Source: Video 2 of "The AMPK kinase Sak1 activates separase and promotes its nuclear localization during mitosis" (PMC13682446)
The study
Separase (Esp1) is the protease that cuts cohesin so sister chromatids can separate. The authors ask whether the kinase Sak1 affects separase, using Saccharomyces cerevisiae strains that include SAK1-E50K, a point mutant of Sak1 found in a genetic screen with a separase mutant.

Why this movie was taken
It compares two strains mixed in one chamber at 25°C. Both carry Esp1-eGFP (green, separase). Only the wild-type strain also carries Htb2-mCherry (red, histone, marks nuclei), so green cells without red are SAK1-E50K. Cells were arrested in metaphase by removing Cdc20, then released into anaphase by restoring it. Panels, left to right: EGFP, mCherry, merge. Airyscan2 imaging. The printed clock runs from 0 to 48 min; the caption says one image every 2 min, but 17 frames over 48 min suggests about 3 min. How t = 0 relates to release is not stated. Scale bar 10 µm.

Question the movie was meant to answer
Where is separase in the cell over time after release, and does this differ between wild-type and SAK1-E50K cells?

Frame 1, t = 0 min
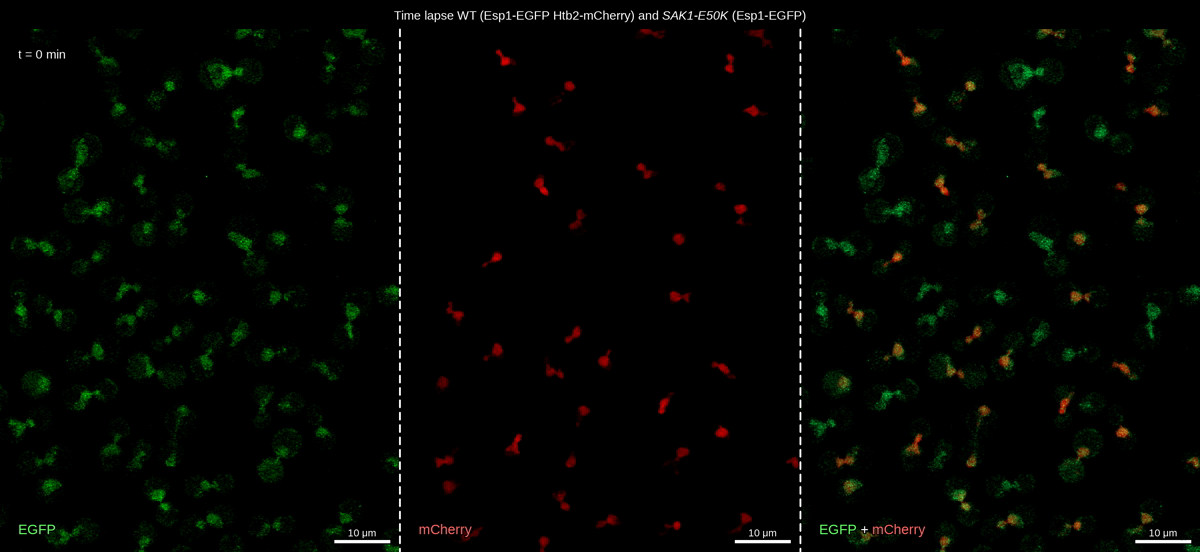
Separase sits mainly in the nucleus of both strains, as expected for cells held in metaphase with their sister chromatids still joined by cohesin. In budding yeast, other work shows that securin (Pds1) binds Esp1, keeps it inactive, and promotes its nuclear localization, spindle loading and stability (PMC5880407). Once Cdc20 returns, APC/C-Cdc20 marks securin for destruction, and freed separase cuts the cohesin subunit Scc1 so that the spindle can pull the sisters apart. Sak1 is best known for activating Snf1, the yeast AMPK. The mixed chamber asks whether SAK1-E50K changes where separase goes as this happens.

Most cells are large-budded, and many nuclei are pinched into hourglasses across the bud neck, the usual form of a Cdc20-depleted arrest (PMC5365125). In wild-type cells, Esp1-eGFP overlaps Htb2-mCherry but in places reaches beyond the chromatin, probably into chromatin-poor nucleoplasm; the cytoplasm holds only a faint signal. SAK1-E50K nuclei have similar shapes and hold about 1.3 times as much Esp1 above cytoplasm, although without the histone marker their chromatin cannot be followed. In one wild-type cell a compact histone mass fills one side of the neck while only a faint, curved chromatin strand, surrounded by separase, enters the other body. This is probably a metaphase nucleus with its rDNA or another chromosome arm looped into a nuclear projection, as described in other mid-mitotic arrests (PMC9375157), rather than an early anaphase.

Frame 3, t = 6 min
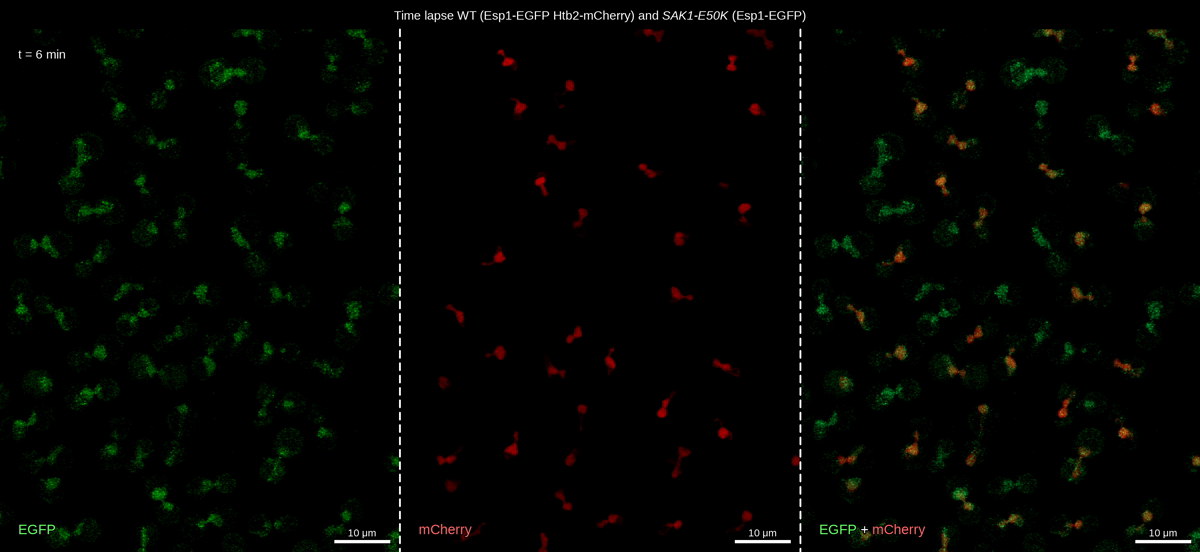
Most cells of both strains still behave as metaphase cells: the nucleus stays in one piece across the bud neck, and separase stays concentrated inside it. Wild-type hourglass nuclei shift and bend over these 6 min without their histone masses parting, probably because cytoplasmic microtubules and motors tug on a short spindle while cohesin still holds the sisters. In other Cdc20-depleted cells, chromatin passes back and forth through the neck every 5 to 15 min without anaphase (PMC5365125), so movement alone does not show cohesin cleavage.

One wild-type cell stands out. Its chromatin sat mainly on one side of the neck at 0 and 3 min, but by 6 min it stretches into the other cell body, with separase along the same strand. This may be early anaphase, in which case cohesin cleavage has begun there; a nucleus pulled through the neck before anaphase would look similar, so later separation must decide. In the cell whose faint chromatin strand reaches across the neck, the strand bends and swings while the main mass stays compact and separase-rich, as expected of a flexible loop still in metaphase.

SAK1-E50K nuclei also remain separase-rich, with no clear difference in location yet.

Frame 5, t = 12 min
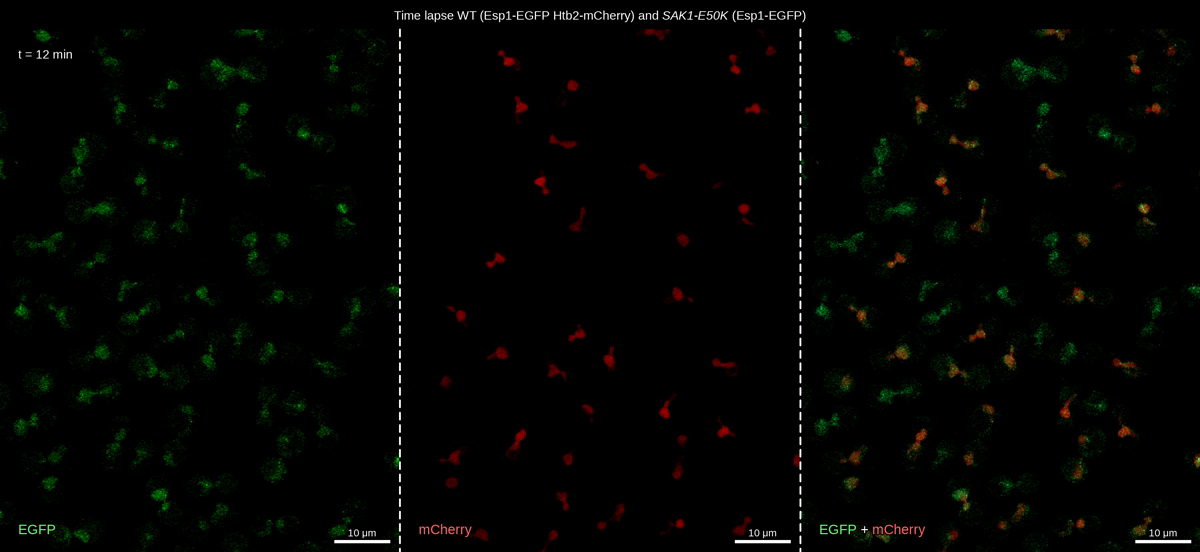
Anaphase is now underway in individual wild-type cells. The cell whose chromatin was stretching at 6 min has two histone masses, one on each side of the neck, from 9 min on, so its sisters have probably separated. Its separase looks more spread through both cell bodies and less nuclear, though the signal is faint. Another wild-type nucleus draws out into a dumbbell by 12 min and has already lost about half of its nuclear Esp1.

A third wild-type cell shows separase changing place. Its hourglass nucleus gains a bright Esp1 spot at 9 min, then by 12 min the chromatin is drawn out with separase along a thin strand. Other work finds Esp1 moving from kinetochores to the central spindle at anaphase onset (PMC5880407), so this is probably separase gathering on that machinery as the spindle elongates, but the spot lasts one frame and no spindle marker confirms it. A weaker spot in another wild-type nucleus at 12 min is no stronger than the usual graininess of Esp1.

Most nuclei remain undivided. One SAK1-E50K nucleus moves from one cell body into an hourglass across the neck; without histone marking, this could be nuclear migration or early anaphase. With so few cells changing, no strain difference is established.

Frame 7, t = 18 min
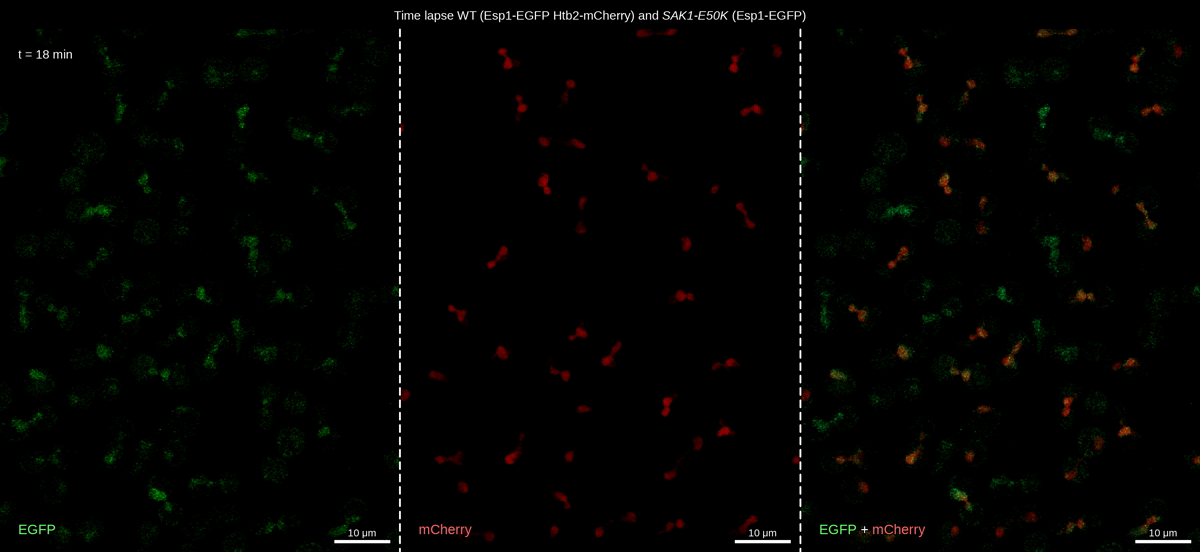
More cells of both strains enter anaphase, and nuclear separase falls as they do. The wild-type hourglass that held a weak Esp1 spot at 12 min is now a dumbbell, its two histone masses joined by a thin bridge, and separase lies along its length. The earlier, brighter spot-bearing cell has gone further: its chromatin strand has resolved into two masses with little separase left over them. In that cell the spot preceded stretching, which fits loading onto spindle poles or the spindle, but it is one example. The wild-type cell with the looped strand now gathers chromatin in its other body, so its nucleus is dividing too, and other wild-type nuclei split in two.

Among followed cells, 11 of 20 SAK1-E50K and 8 of 26 wild type have now lost more than half of their nuclear Esp1 excess. Several mutant hourglass signals part, then fade to a weak haze across both cell bodies. The haze does not brighten as the nucleus fades, so separase spread into the cytoplasm, loss of Esp1 protein as securin disappears, or both could explain the change. Bleaching contributes, but undivided neighbours stay nuclear-bright. Chromatin separation in these mutants remains inferred. The mutant may be slightly ahead, but with timing this scattered the difference is not secure.

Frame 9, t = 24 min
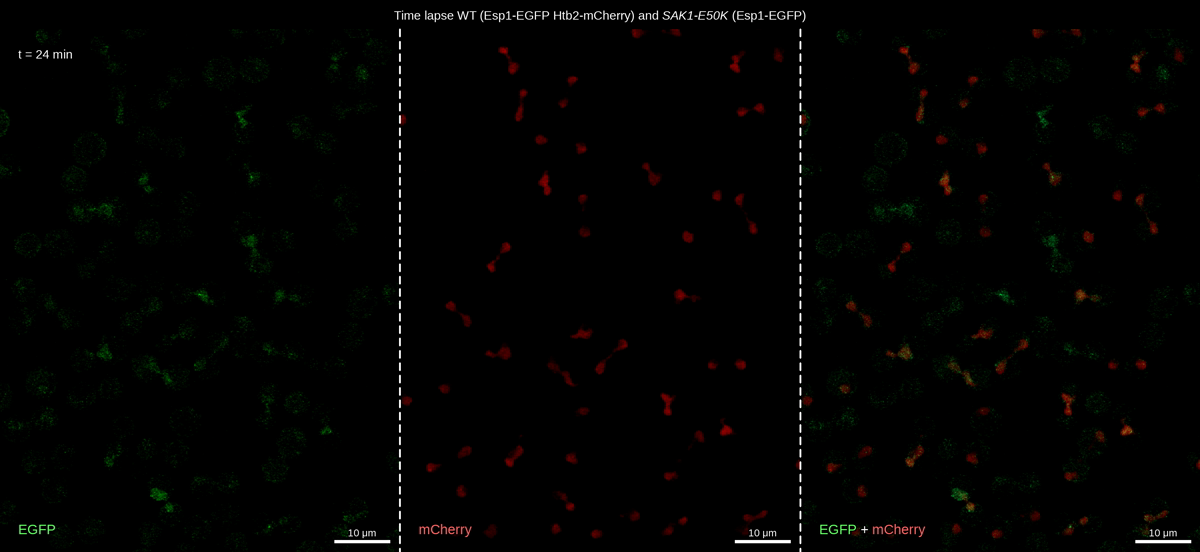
Anaphase now spreads through many cells, and separase leaves the nucleus while the daughter chromatin masses are still joined. Several wild-type hourglasses become long dumbbells. In one, Esp1 still covers the stretched nucleus at 18 and 21 min, but by 24 min two compact masses on a thin bridge keep little of it. The earlier dumbbell with Esp1 along its length also loses most of that signal. Yeast mitosis is closed and Esp1 is large, so envelope breakdown or passive leakage is unlikely. Loss of securin probably ends nuclear retention, allowing transport out through pores, and may also leave Esp1 less stable, since securin supports both its nuclear localization and its stability (PMC5880407).

Another wild-type nucleus elongates with separase still inside, so loss can follow the start of elongation.

SAK1-E50K cells show the same progression: some hourglasses draw out into paired lobes that remain separase-rich, while others fade to whole-cell haze. By now 17 of 20 followed mutant nuclei and 18 of 26 wild-type nuclei have lost more than half of their Esp1 excess. Undivided nuclei of both strains keep separase, although dimmer; the brightest undivided pair has lost about 40% since 0 min, a guide to how much bleaching can take. The mutant is not behind, and may lead slightly.

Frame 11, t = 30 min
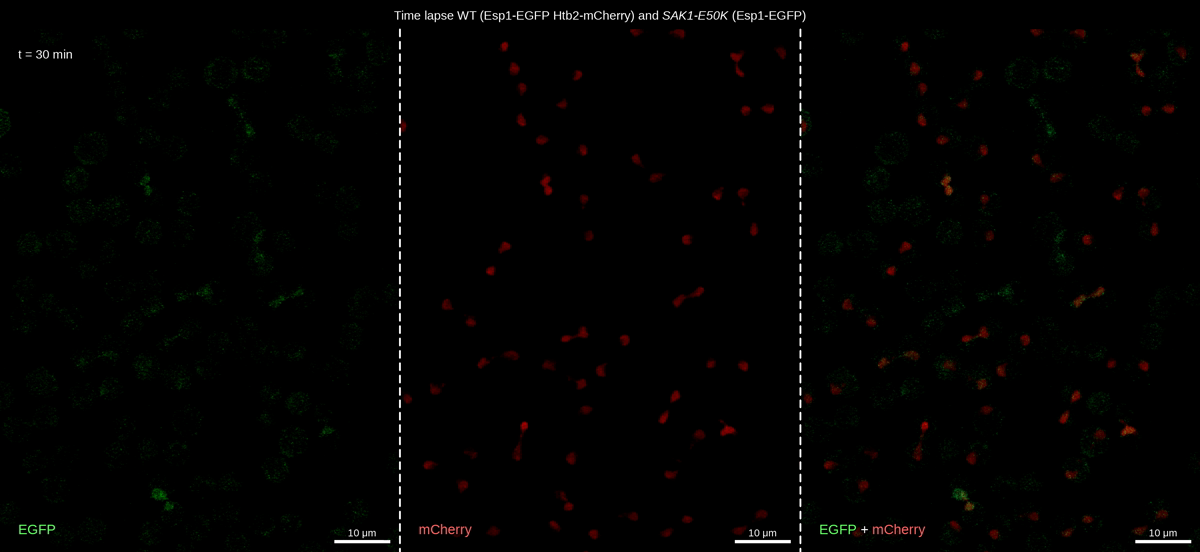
Most released cells are now completing chromosome segregation, and nuclear separase has fallen steeply. The wild-type dumbbell still filled with Esp1 at 24 min parts into two histone masses by 27 min. By 30 min, only a weak Esp1 haze remains around each mass across its cell body. This fall far exceeds bleaching, as judged from a pair of nuclei that keep their Esp1. Yet the cytoplasm does not gain brightness in step: allowing for bleaching, the cytoplasmic haze is no brighter after nuclear loss than before, and the in-focus signal of the whole cell drops by about half. Nuclear Esp1 may therefore be diluted into the much larger cytoplasm, partly degraded once securin is gone, or both; these frames do not separate the two.

In most wild-type cells, half of the nuclear Esp1 is gone within about 3 min of the nucleus starting to elongate, so the two events run together, as expected if falling securin permits both. Exceptions exist. One wild-type nucleus loses most of its separase by 27 min while still a short hourglass, then stretches into a long dumbbell at 30 min; two others elongate with Esp1 still inside.

In SAK1-E50K, one pair of separase-rich lobes fades to whole-cell haze within 6 min, while other nuclei elongate and still retain Esp1. A few undivided wild-type nuclei stay separase-rich, probably responding late. The mutant clearly clears nuclear separase; no delay is evident.

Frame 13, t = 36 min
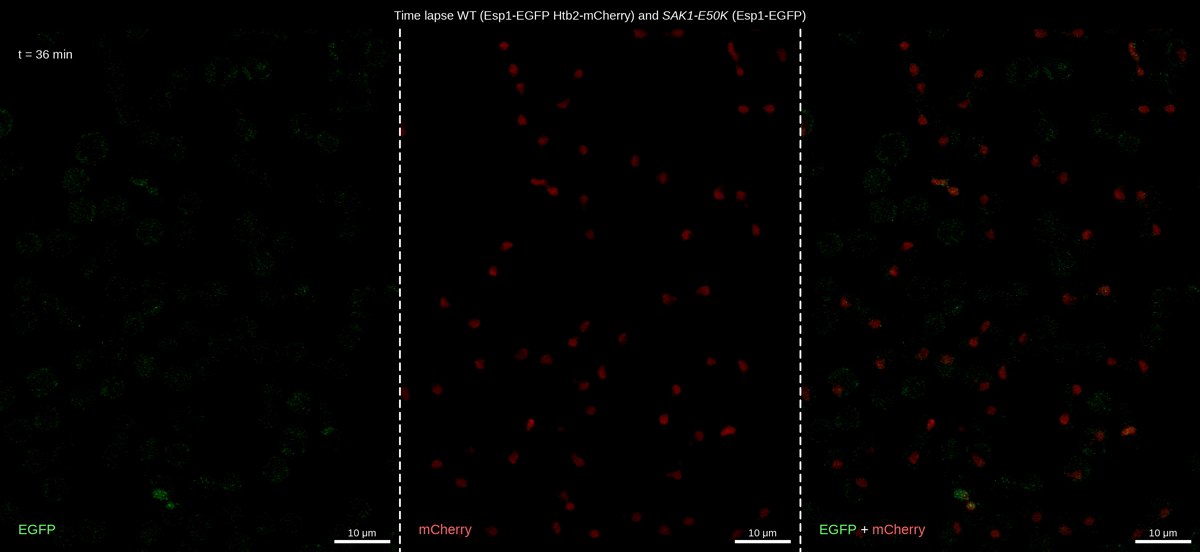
Separase has now left nearly all the divided nuclei, so the population is moving into late anaphase or beyond. In the wild-type dumbbell that was still filled with Esp1, the histone masses move apart by 33 min, leaving separase in a few spots along the bridge; by 36 min the visible bridge is gone and little Esp1 remains on the chromatin. The spots could be separase on the elongating spindle or the last Esp1 in the stretched nucleus. Other wild-type bridges also thin or disappear as the daughter nuclei become compact.

The separase-rich lobes of several SAK1-E50K cells fade into whole-cell haze, mostly within 3 min. One retains a short Esp1 streak, perhaps on its spindle.

Two late wild-type hourglasses are only now stretching, with Esp1 still inside. Among the cells followed, the nuclei that clearly retain separase at 36 min are all wild type, so these frames give no sign that the mutant clears separase more slowly and suggest that it finishes sooner.

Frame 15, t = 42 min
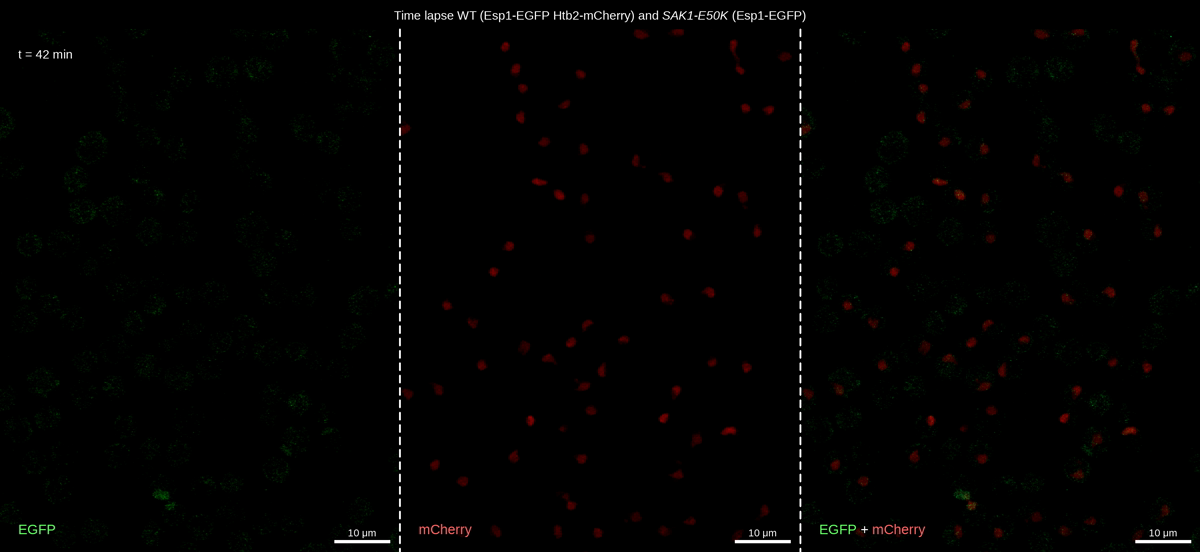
The last wild-type stragglers are now segregating their chromosomes, while most other cells have finished losing nuclear separase. The late hourglass still filled with Esp1 at 36 min draws its histone masses apart by 42 min, and the connection between them is no longer visible. Some Esp1 lingers on both masses, so chromatin separation here precedes full clearance. The other late nucleus, already stretched at 36 min, stays a dumbbell whose histone bridge thins only slowly, with traces of Esp1 along it; its segregation is unusually slow.

The Esp1 streak in one SAK1-E50K cell dissolves into whole-cell haze by 39 min, as expected for separase leaving a nucleus or spindle. Late whole-cell haze is about 1.7 times stronger in SAK1-E50K than in wild type. Mutant nuclei were also brighter at the start, so this is probably a standing difference in Esp1 amount or in the strain's background fluorescence, rather than extra export now.

One wild-type nucleus stays undivided with Esp1 inside, and a compact, Esp1-bright pair with weak histone signal keeps its shape while dimming slowly, as bleaching would produce; these cells may be delayed or unhealthy.

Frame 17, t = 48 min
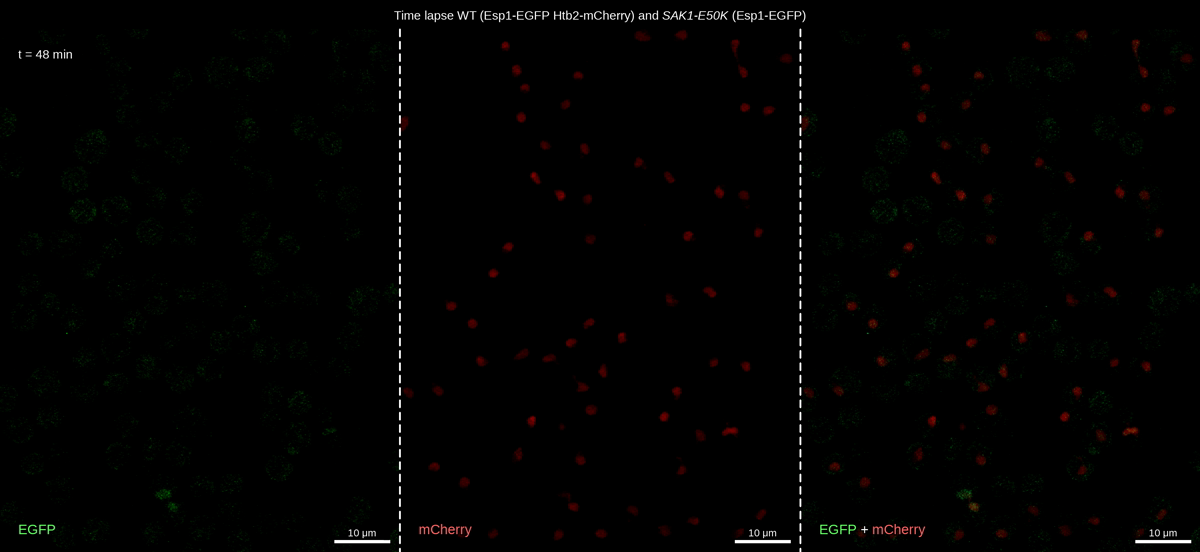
The last wild-type straggler to part its chromatin is now clearing separase from its daughter nuclei, and the population settles into a state after nuclear loss. The histone masses that still carried Esp1 at 42 min move somewhat farther apart, and the stretched one becomes compact. Their Esp1 fades over the same 6 min to little more than traces, so clearance here trails chromatin separation by a few minutes. In the other late dumbbell, the histone bridge thins but does not fully clear.

Elsewhere, separase stays as weak whole-cell haze in SAK1-E50K, with little over most wild-type chromatin. Neither strain visibly reloads its nuclei, probably because APC/C activity keeps securin low. The compact bright pair still holds about 40% of its first nuclear signal, whereas most nuclei keep about 10%, so nuclear loss elsewhere is not simply bleaching; the undivided wild-type nucleus also still holds Esp1.

Both strains therefore lose nuclear separase during anaphase. Across the cells followed, SAK1-E50K nuclei lose half of their Esp1 at a median of 18 min and wild-type nuclei at 21 min, and the slowest cells are wild type. The mutant thus shows no delay and perhaps a small lead, but this is one field, one frame interval of difference, and not aligned to anaphase onset.

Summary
Separase (Esp1) starts concentrated in undivided nuclei, many of them hourglasses across the bud neck, in both strains (0 min); SAK1-E50K nuclei hold about 1.3 times as much. From other work, securin restrains Esp1 and supports its nuclear localization and stability (PMC5880407). Restored Cdc20 lets APC/C mark securin for destruction, so Esp1 can cut cohesin and the spindle can part the sisters. Few wild-type cells divide their chromatin by 12 min. Anaphase spreads between 15 and 30 min: hourglasses become dumbbells and then paired histone masses, while nuclear Esp1 falls and only a weak haze is left across the cell bodies. SAK1-E50K nuclei show the same sequence, although their chromatin is unmarked. By 36 min nearly all divided nuclei have lost most Esp1. A late wild-type nucleus separates by 42 min and is nearly cleared by 48 min. A compact bright pair keeps about 40% of its Esp1 to the end, while most nuclei keep about 10%, so bleaching alone cannot explain the loss. Nuclei do not visibly reload, probably because APC/C keeps securin low.

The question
Separase is mainly nuclear before anaphase, sometimes along the stretched nucleus during it, and then only a weak whole-cell haze. Both strains follow this course. Nuclear Esp1 falls to half at a median of 18 min in SAK1-E50K (20 cells) and 21 min in wild type (26 cells); allowing for bleaching, 21 and about 26 min. The slowest cells are wild type. The mutant is therefore not delayed and may be slightly early, though the difference is borderline and rests on one field. Companion footage of cells lacking Sak1 shows mostly diffuse Esp1 from the start, so SAK1-E50K does not behave like loss of Sak1. The 0 and 12 min frames show nuclear retention, 18 to 30 min the loss, and 36 to 48 min the dispersed state. The movie answers the location question clearly, but the strain comparison only partly: release times scatter, the mutant lacks a histone marker, and signals bleach. It does not report separase activity, and does not show how much nuclear Esp1 is exported rather than degraded.

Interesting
1. Nuclear loss and nuclear elongation are closely timed: in 20 of 22 wild-type cells half of the Esp1 is gone within 3 min of the start of elongation, or about 6 min after it when bleaching is allowed for. One nucleus lost Esp1 while still a short hourglass (27 min), and another kept some after its masses parted (42 min). Falling securin may drive both, with occasional slippage. Confidence is moderate; following securin, an Scc1 cleavage sensor and Esp1 in the same cells would test it.

2. The cytoplasm does not brighten as nuclei empty, and whole-cell Esp1 signal roughly halves even after allowing for bleaching. Separase may be degraded after it loses securin, as well as exported. Confidence is low to moderate, because display black level and a single focal plane can hide dilute cytoplasmic Esp1; photoconversion of nuclear Esp1, and Esp1 blots through release, would test it.

3. SAK1-E50K cells carry more Esp1 signal from the start (nuclei about 1.3 times at 0 to 6 min) and a stronger late haze (about 1.7 times). The mutant may hold more or stabler Esp1, but cell size, strain construction or background fluorescence could explain it: untagged cells in a companion movie also show a faint haze. Confidence is low to moderate; Esp1 blots, an untagged SAK1-E50K control and swapping the histone marker between strains would test it.

